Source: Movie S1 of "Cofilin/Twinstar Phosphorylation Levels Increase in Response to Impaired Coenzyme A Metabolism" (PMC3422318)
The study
The authors lower the activity of pantothenate kinase (dPANK/Fbl in Drosophila), the enzyme for the first step of coenzyme A synthesis, in cultured Drosophila S2 cells and human neuroblastoma cells, and examine cell shape and actin regulation. Loss of this enzyme was already known to lower coenzyme A in S2 cells.

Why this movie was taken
It is one of four live recordings comparing control and dPANK/Fbl RNAi cells, each with or without pantethine, a compound that restores coenzyme A. This one shows S2 cells treated with dsRNA against dPANK/Fbl, without pantethine. Cells were seeded in glass-bottom dishes coated with concanavalin A, which is used to induce S2 cells to flatten and spread. Single panel, phase contrast, no fluorescent marker; 63× glycerol-immersion lens on an inverted Zeiss confocal microscope. One frame every 20 s for 20 min. No clock or scale bar is printed; the time since seeding is not given.

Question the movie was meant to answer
How do the shape and edges of dPANK/Fbl-depleted cells behave over time on this surface?

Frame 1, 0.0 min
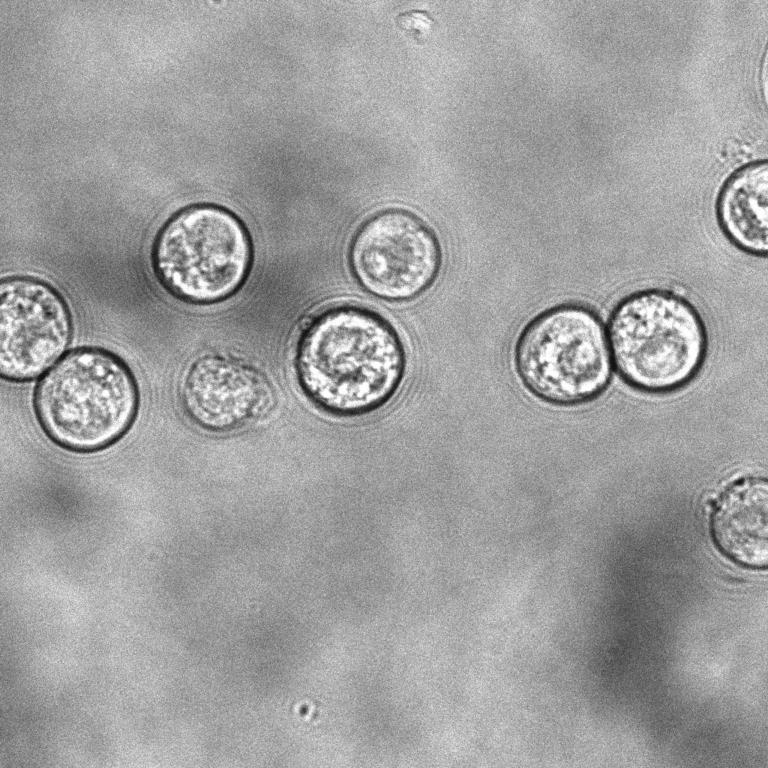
These are Drosophila S2 cells, a haemocyte-like line that normally grows loosely attached and rounded. On concanavalin A, a lectin that binds surface sugars, S2 cells usually flatten over tens of minutes into discs. In other studies, SCAR and Arp2/3 build a branched actin network that pushes the rim outward, while cofilin and other turnover factors recycle filaments as the network flows inward. The cortex, actin plus myosin II beneath the membrane, resists by pulling the cell round. Here, dPANK/Fbl RNAi has limited the first step of coenzyme A synthesis, so the movie asks whether a metabolic shortage disturbs that balance at the cell edge.

Most cells are still round: their edges are smooth, thick and strongly refracting, as expected of tall, near-spherical bodies, and no broad, thin lamella surrounds them. Cortical tension therefore seems to dominate over spreading. Touching neighbours flatten against each other, showing that they adhere or have recently divided. Granular cytoplasm and, in some cells, a probable nucleus are visible. One fainter cell has an irregular, lobed margin, perhaps blebs, a small ruffle or a failing cell, and a few others carry small surface bumps. Because time since seeding is unknown and there is no control here, roundness alone cannot yet be blamed on coenzyme A loss.

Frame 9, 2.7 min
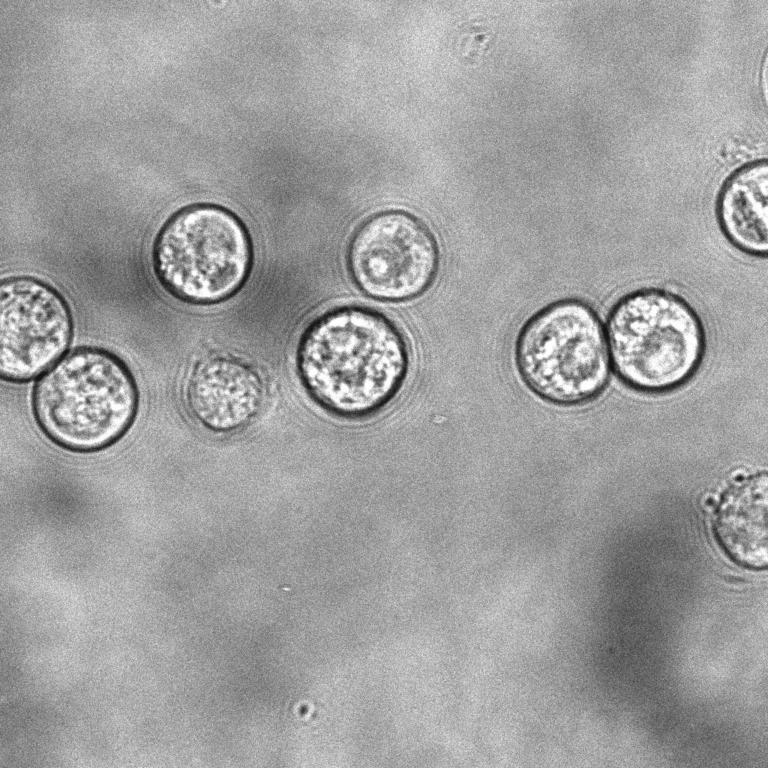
The irregular cell is remodelling its edge within tens of seconds, which makes an inert, dead cell unlikely. Its side lobe first becomes a blunt point, the upper margin then ruffles, and by now these projections have mostly drawn in around a compact granular body with a faint, uneven fringe. The protrusions shift and collapse without enlarging the cell's footprint. Short-lived actin ruffles or pressure-driven blebs pulled back by the cortex could both do this, and phase contrast cannot separate them.

The left cell of the touching pair also starts to change: its top narrows slightly, with a straighter free side, while its rim stays thick. Uneven cortical tension or a pull through the contact could do this. The remaining cells stay round and gain no lamella, so their cortex probably still holds against spreading. Their granules rearrange, showing that the cytoplasm is mobile, though slight rolling could contribute. The large round cell loses the bubble-like bump on its shoulder, perhaps by retraction or by turning out of focus. The cell at the field edge keeps the two dark beads it had at the start. The upper one stands clear of the rim for a while and then sits against it again, so blebs, attached vesicles or debris all remain possible.

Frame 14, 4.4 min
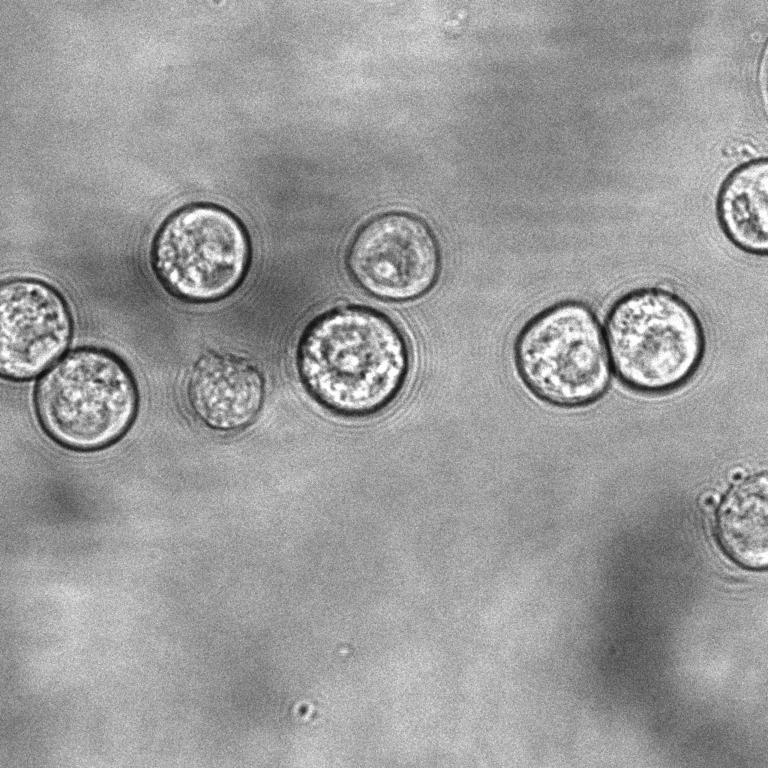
The paler round cell above the large one has begun to deform: it loses its circular outline from about 3.4 min and by now has a blunt corner on one side. The change builds steadily over about a minute, which fits a local imbalance between pushing and cortical tension. Local actin assembly, a new adhesion to concanavalin A or a weaker patch of cortex could each cause it. The rim stays smooth and no thin lamella appears, so this is deformation rather than clear spreading. The left cell of the touching pair goes further the same way, its top narrowing beside a straightened free side.

The large cell shows a small bump at its upper edge at 3.7 to 4.1 min that has largely flattened by 4.4 min, leaving a break in the rim. This mark slides slowly round the edge while it fades, so it is probably a surface feature carried by cell turning or cortical flow. A reabsorbed bleb or a stuck particle could both look like this. The irregular cell again puts out a small point from its upper margin without widening its base, supporting repeated, unproductive protrusion. The field-edge cell keeps its beads, so those are not rapidly cycling blebs. The other cells remain round.

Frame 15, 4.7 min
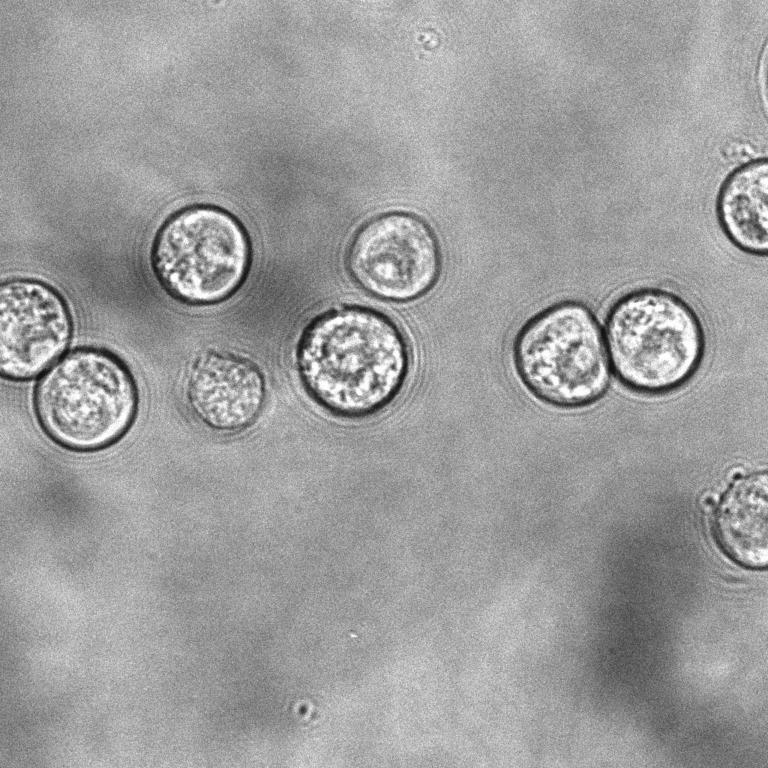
The cells mostly hold their shape over these 20 s, so there is still no sign of organised spreading. The paler cell keeps its blunt corner with a smooth rim, neither pushing it outward nor rounding up again. Its deformation is therefore more than a momentary flicker, and a local attachment or a stable cortical imbalance could hold it.

The irregular cell's ragged upper margin settles into a straighter, more continuous edge with a small corner at one end, while its footprint stays about the same. This probably reflects the cortex drawing in, or a ruffle folding back. The large cell has a small break in its dark rim where the bump flattened, perhaps a shallow fold or the remnant of a bleb, though a particle on the surface could also cause it.

Granules in the large cell and its neighbours change arrangement, so the interior stays mobile inside a nearly fixed outline, although slight focus change may contribute.

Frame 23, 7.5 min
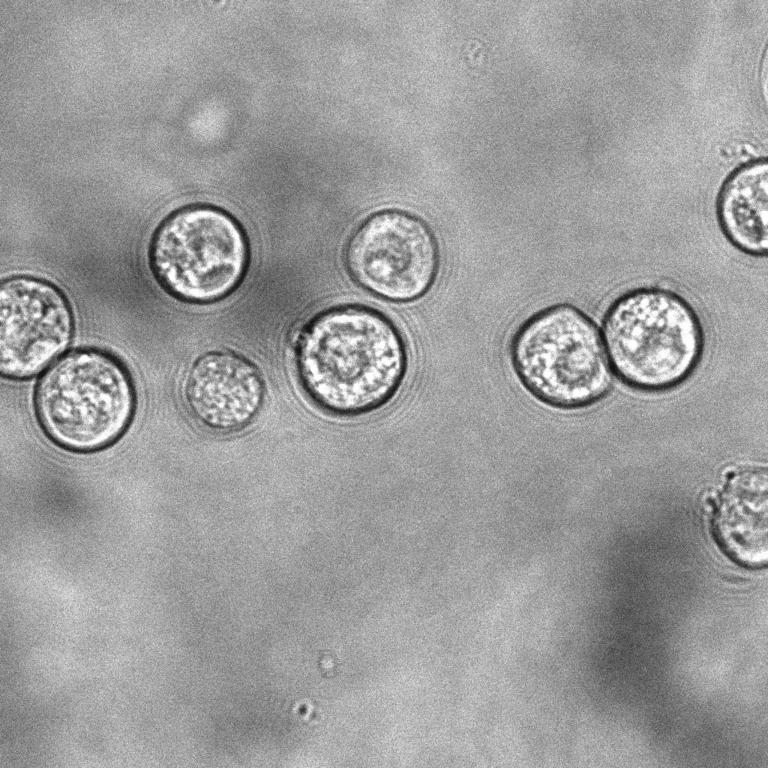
The fainter, irregular cell has rounded up. Its ragged upper edge smooths progressively, and by 7.5 min a nearly continuous circular rim encloses its granular body. No new projection replaces the old ones and its footprint has not grown, so cortical tension has probably won over this bout of ruffling or blebbing.

Meanwhile the left cell of the touching pair completes a slow change the other way: the narrowing that began in the first minutes sharpens from about 5.7 min into a blunt corner at its top, with straight sides on both flanks. A build-up over several minutes is too slow for a single bleb. Uneven cortical tension, a local adhesion or a pull through the cell contact fits better. Its rim stays thick, with no lamella. The paler cell also keeps its flattened, cornered outline.

The large cell's upper break has closed, a small bump shows briefly on its side near 5.7 min, and by 7.5 min fresh bumps roughen its left shoulder. That place is well round from the break, so these are either new blebs or surface features carried round as the cell turns. The field-edge cell keeps its beads, and its margin between them looks more indented. Shape changes therefore remain local and uncoordinated.

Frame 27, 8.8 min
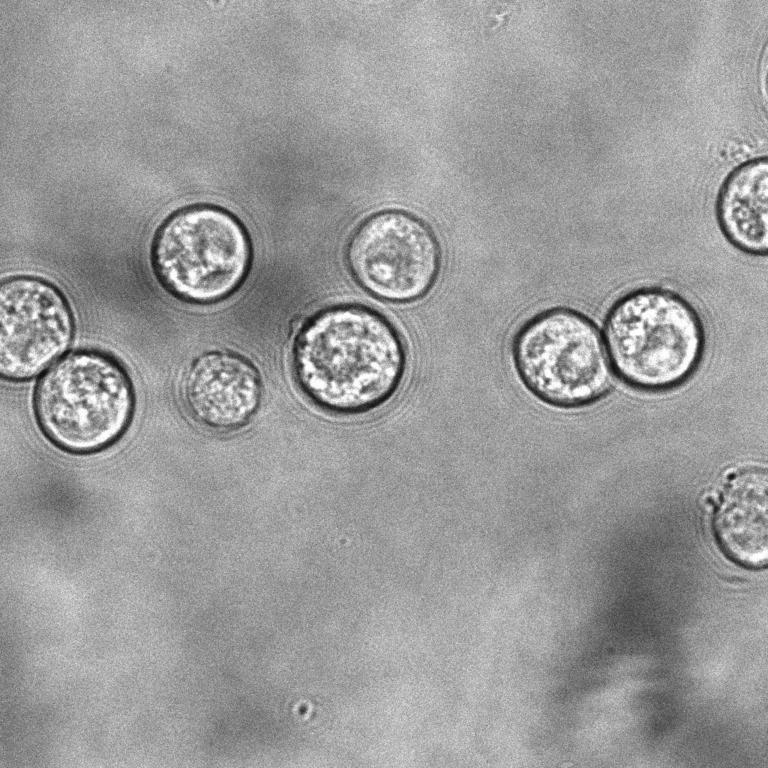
The left cell of the touching pair loses its corner but not its distortion: the corner softens from about 7.8 min, and by 8.8 min its top is a smooth dome, while the cell stays as elongated as before. Its lower margin now runs past the edge of its partner, as if the two cells overlap there. The cortex has probably smoothed a sharp local kink, through myosin tension or repair of a weak patch, without restoring the round shape. A turn of the cell against its partner could also move the corner out of view and shift the contact. The paler cell's corner is blunter too, although its outline is still less circular than at the start, so a partly relaxed attachment or a lasting cortical imbalance both remain possible.

The large cell's shoulder bumps are reduced to one small, pale protrusion, consistent with partial bleb retraction, though a surface particle remains possible. The formerly ragged cell stays compact with a slightly uneven rim, and the field-edge cell keeps its beads. No cell has gained a lamella, so the edges change without producing spreading.

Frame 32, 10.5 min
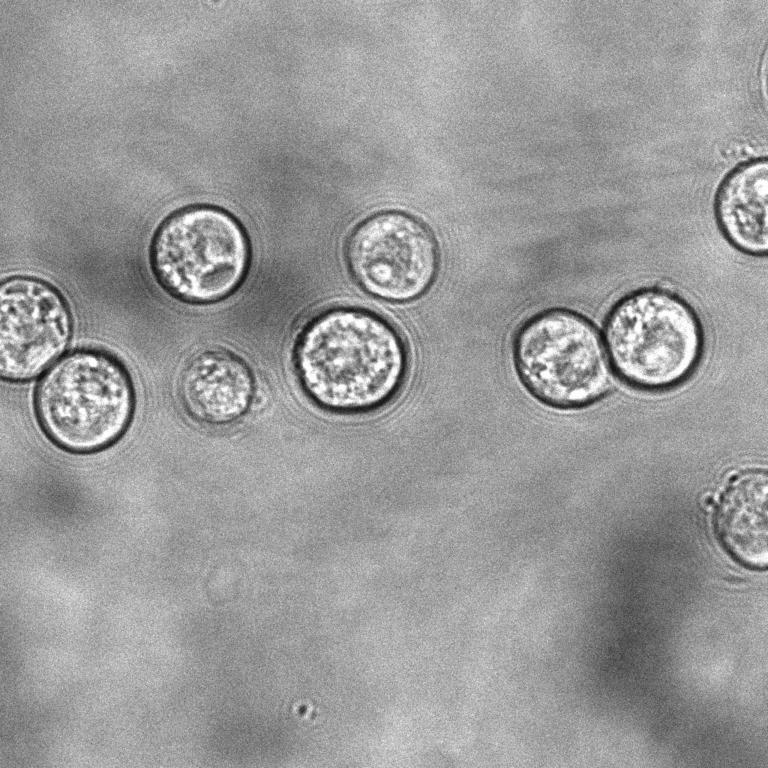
The formerly ragged cell is protruding again, so its rounding was a pause rather than an end to edge activity. Its rim is smooth by 9.8 min, then a small, pale, bubble-like bump appears on the side facing the large cell within about 20 s and is still there at 10.5 min. Such abrupt growth of a rounded, clear projection fits a bleb: the membrane bulges under internal pressure where the cortex is weak or detached, and actin would normally refill it later. A small ruffle or a drifting vesicle sticking to the surface remains possible. The cell body does not widen, so this still gains no spread area.

The large cell's shoulder projection shrinks steadily and has almost gone, which supports retraction into the cortex, though the cell turning could also hide it. The paler cell and the touching pair keep their shapes while granules shift inside, and no lamella forms: cortical tension still appears to prevail.

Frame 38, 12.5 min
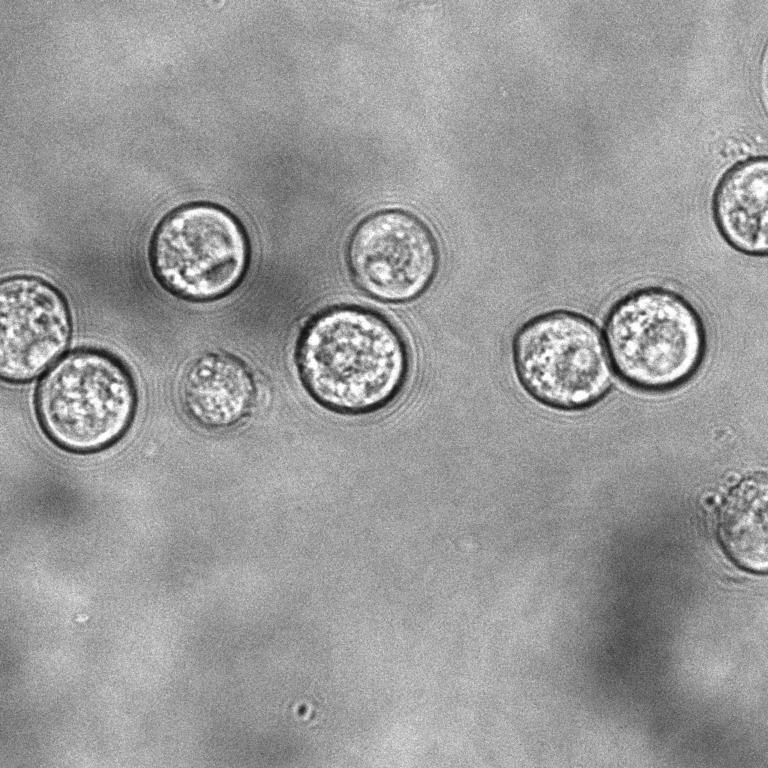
The left cell of the touching pair deforms in a new place. Its dome is still smooth at 11.2 min, then gradually flattens, and by 12.5 min it meets the free side at a blunt corner. A second corner on the same cell suggests recurring cortical imbalance or intermittent attachment, though slow turning could bring a fixed corner into profile. Its partner stays round. The small bump on the partner's top varies in contrast but remains, so it is a durable structure, such as an attached vesicle or a stable bleb, rather than a cycling protrusion.

The formerly ragged cell's compact bump has given way to a broader, faint fringe on the same side, widest around 11.9 min. The bleb may have spread or been followed by a small ruffle, but the granular body has not widened. In the round cell on the far side of it from the field-edge cells, a clear compartment with a dark border stands out more strongly beside the probable nucleus. This is probably a vacuole, although turning or focus could sharpen it. The field-edge cell keeps its beads while its upper rim becomes less distinct, perhaps through local cortical remodelling or a focus change. Edge activity continues without any cell building a lamella.

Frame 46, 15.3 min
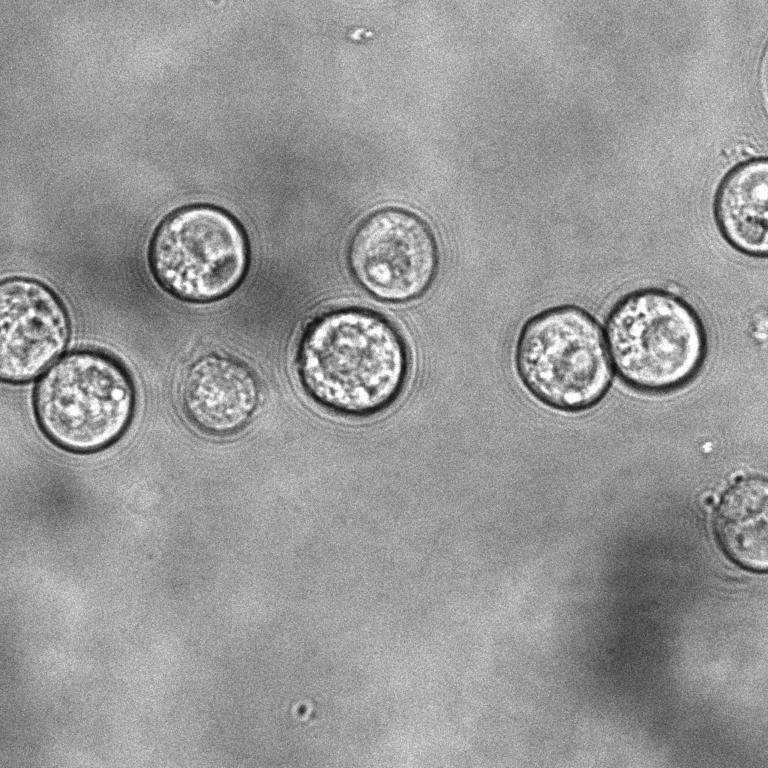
The formerly ragged cell goes through another protrude-and-retract cycle: the fringe facing the large cell draws out into a blunt point by about 13.9 min, granular cytoplasm moves into it by 14.6 min, and it is largely gone by 15.3 min, leaving a rounder rim. A clear protrusion that fills and is then drawn back fits a bleb or ruffle recovered by the cortex, and the footprint again barely changes.

The left cell of the touching pair shifts its distortion from its free side toward its top, and is at its least elongated since about 7 min. Its probable nucleus becomes clearer over the same period, so slow turning now seems at least as likely as a new cortical imbalance. Its partner's top bump persists and shifts a little along the rim, which also fits slow rocking of the pair.

The field-edge cell regains a more continuous upper rim while keeping its dark beads. A pale internal line now crosses it, perhaps a fold, a vacuole boundary or overlapping cells; division cannot be inferred. Still no cell has formed a lamella.

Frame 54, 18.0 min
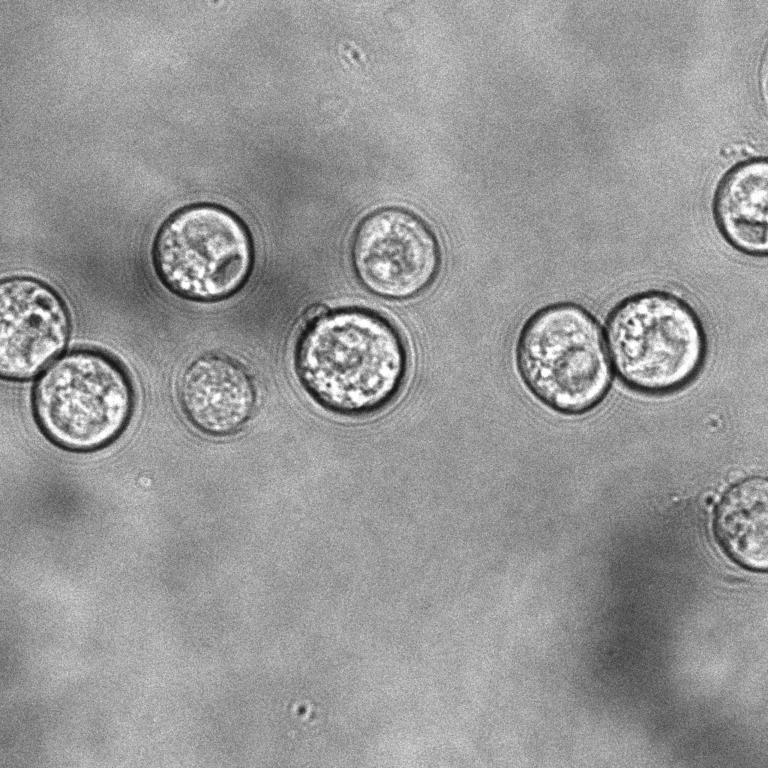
The large cell is putting out a rounded bubble, the clearest in the movie so far. Its upper shoulder is only slightly rough until about 16.9 min, a small bump stands out by 17.6 min, and by 18.0 min it is a clear dome with a thin rim. Growth within a minute or so, with no granules visible inside, fits a bleb, in which membrane lifts off weakened cortex; in zebrafish germ cells, blebs inflate as cytoplasm flows in (PMC6391022). Earlier bumps on this cell appeared at several places around its upper half, so no single weak site is established, and a vesicle stuck to the surface is possible.

The left cell of the touching pair elongates steadily again, becoming egg-shaped with its long axis along the contact. The rim stays thick and smooth, so the body is reshaping as a whole, or turning, rather than spreading. Its partner's top bump is fainter but still present.

The formerly ragged cell makes another low corner on its upper side around 16.3 to 16.6 min, then rounds up by 17.6 min, again without spreading. The field-edge cell loses its pale internal line, which argues against a division boundary, and its upper bead gives way to a faint, pale outline. No lamella forms, so cortical tension still appears to outweigh spreading.

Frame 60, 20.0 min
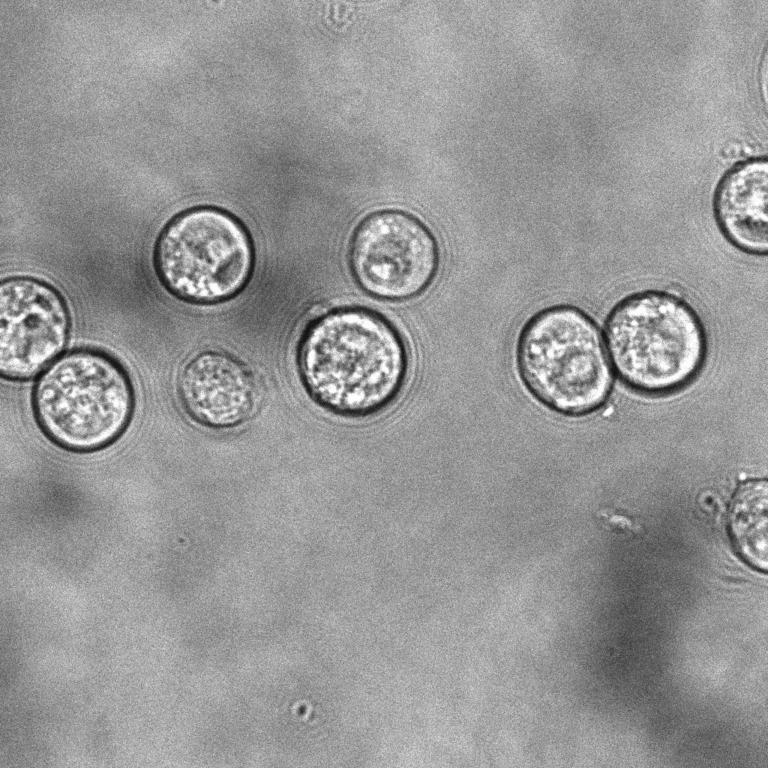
The large cell's bubble does not grow into a protrusion. It fades within about 20 s, stays faint until 19.0 min, returns as a small, sharper bump at 19.3 to 19.7 min, and is paler again by 20.0 min. Bleb retraction by a re-formed, contracting cortex usually takes 1 to 2 min (PMC4632591), so such quick fading and return could also be a vesicle or particle moving in and out of focus. Loose particles do drift nearby.

The field-edge cell's near margin draws away from its dark bead from about 19.3 min, while the bead stays in place. The bead is therefore probably attached to the glass, or tethered to the cell, rather than a simple bleb, and the cell may be retracting there or shifting as a whole. The formerly ragged cell rebuilds a faint fringe facing the large cell without widening. The left cell of the touching pair ends egg-shaped, about a tenth longer than wide, and its partner keeps its top bump.

Over 20 min, no cell forms a lamella. These depleted cells stay rounded, with small, short-lived edge activity, which is consistent with disturbed actin regulation. The movie itself cannot show whether coenzyme A loss is the cause; that needs comparison with control and pantethine-treated cells.

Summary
S2 cells spread on concanavalin A when actin assembly pushes the rim outward faster than cortical tension and retrograde flow pull it back, as known from other work. Here the dPANK/Fbl-depleted cells stay in the rounded state throughout: most keep thick, smooth rims and a nearly constant outline from 0 to 20 min, so cortical tension probably prevails. They are not inert, because granules rearrange and edges deform locally.

The faint cell ruffles or blebs, rounds up by about 7.5 min, bulges from 10.2 min, draws out a point near 13.9 min that fills with granules and retracts by 15.3 min, and has a fringe again at 20.0 min, never gaining lasting area. The left cell of the touching pair narrows from the first minutes, is sharply cornered by 7.5 min, loses the corner by 8.8 min without regaining its round shape, forms a new corner by 12.5 min and ends egg-shaped. The large cell's clearest probable bleb emerges at 17.6 to 18.0 min, fades, returns and is paler again by 20.0 min. The cell at the field edge draws away from a dark bead after about 19.3 min.

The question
Depleted cells remain mostly round and smooth-edged, with small, local projections that appear and retract within tens of seconds to a few minutes. No cell develops a broad lamella. The 0.0, 8.8 and 20.0 min frames show the persistent lack of spreading; 4.7, 10.5, 13.9 and 17.6 to 20.0 min show the edge activity.

The companion recordings show that a lamella would have been visible: control cells, with or without pantethine, and depleted cells given pantethine carry broad, thin lamellae with moving ruffles around many cells from their first frames. Some cell bodies there stay tall and dark-rimmed, so the missing lamella and ruffles, rather than a round body alone, mark the difference. Recovery with pantethine supports coenzyme A shortage as the cause, though each condition is one field, and time since seeding is not given. The movie answers the question clearly for overall shape, but only partly for the edges: phase contrast cannot reliably separate blebs from ruffles, attached particles or cell turning.

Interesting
1. The large cell carries bumps at different places around its upper half (0.0, 3.7 to 5.1, 7.5 to 8.8 and 17.6 to 20.0 min), and the second slides round the rim as it fades. This fits surface features carried by a slowly turning cell, or blebs arising at several sites, better than one weak spot. Confidence is moderate. Imaging membrane and F-actin together would show whether membrane detaches first and actin refills it.

2. The left cell of the touching pair goes from nearly round to about a tenth longer than wide, with no lamella. Uneven cortical tension, a pull through the contact or turning of a non-spherical cell could explain it. The change is clear, but its cause is not. Three-dimensional imaging with a myosin marker would separate these.

3. The faint cell has the most active edge, while similarly treated neighbours stay smooth. It might have deeper depletion, lower dry mass or failing health. I am confident of the difference, not its cause. Quantitative phase imaging, a viability dye and single-cell dPANK/Fbl staining could separate these.

4. The field-edge cell's margin retreats while its dark bead stays put (18.0 versus 20.0 min). The bead could be a glass-anchored adhesion remnant, showing that contacts form but do not support spreading, or simply debris. The retreat is clear, but the interpretation is uncertain. Interference reflection microscopy with a membrane label would test it.

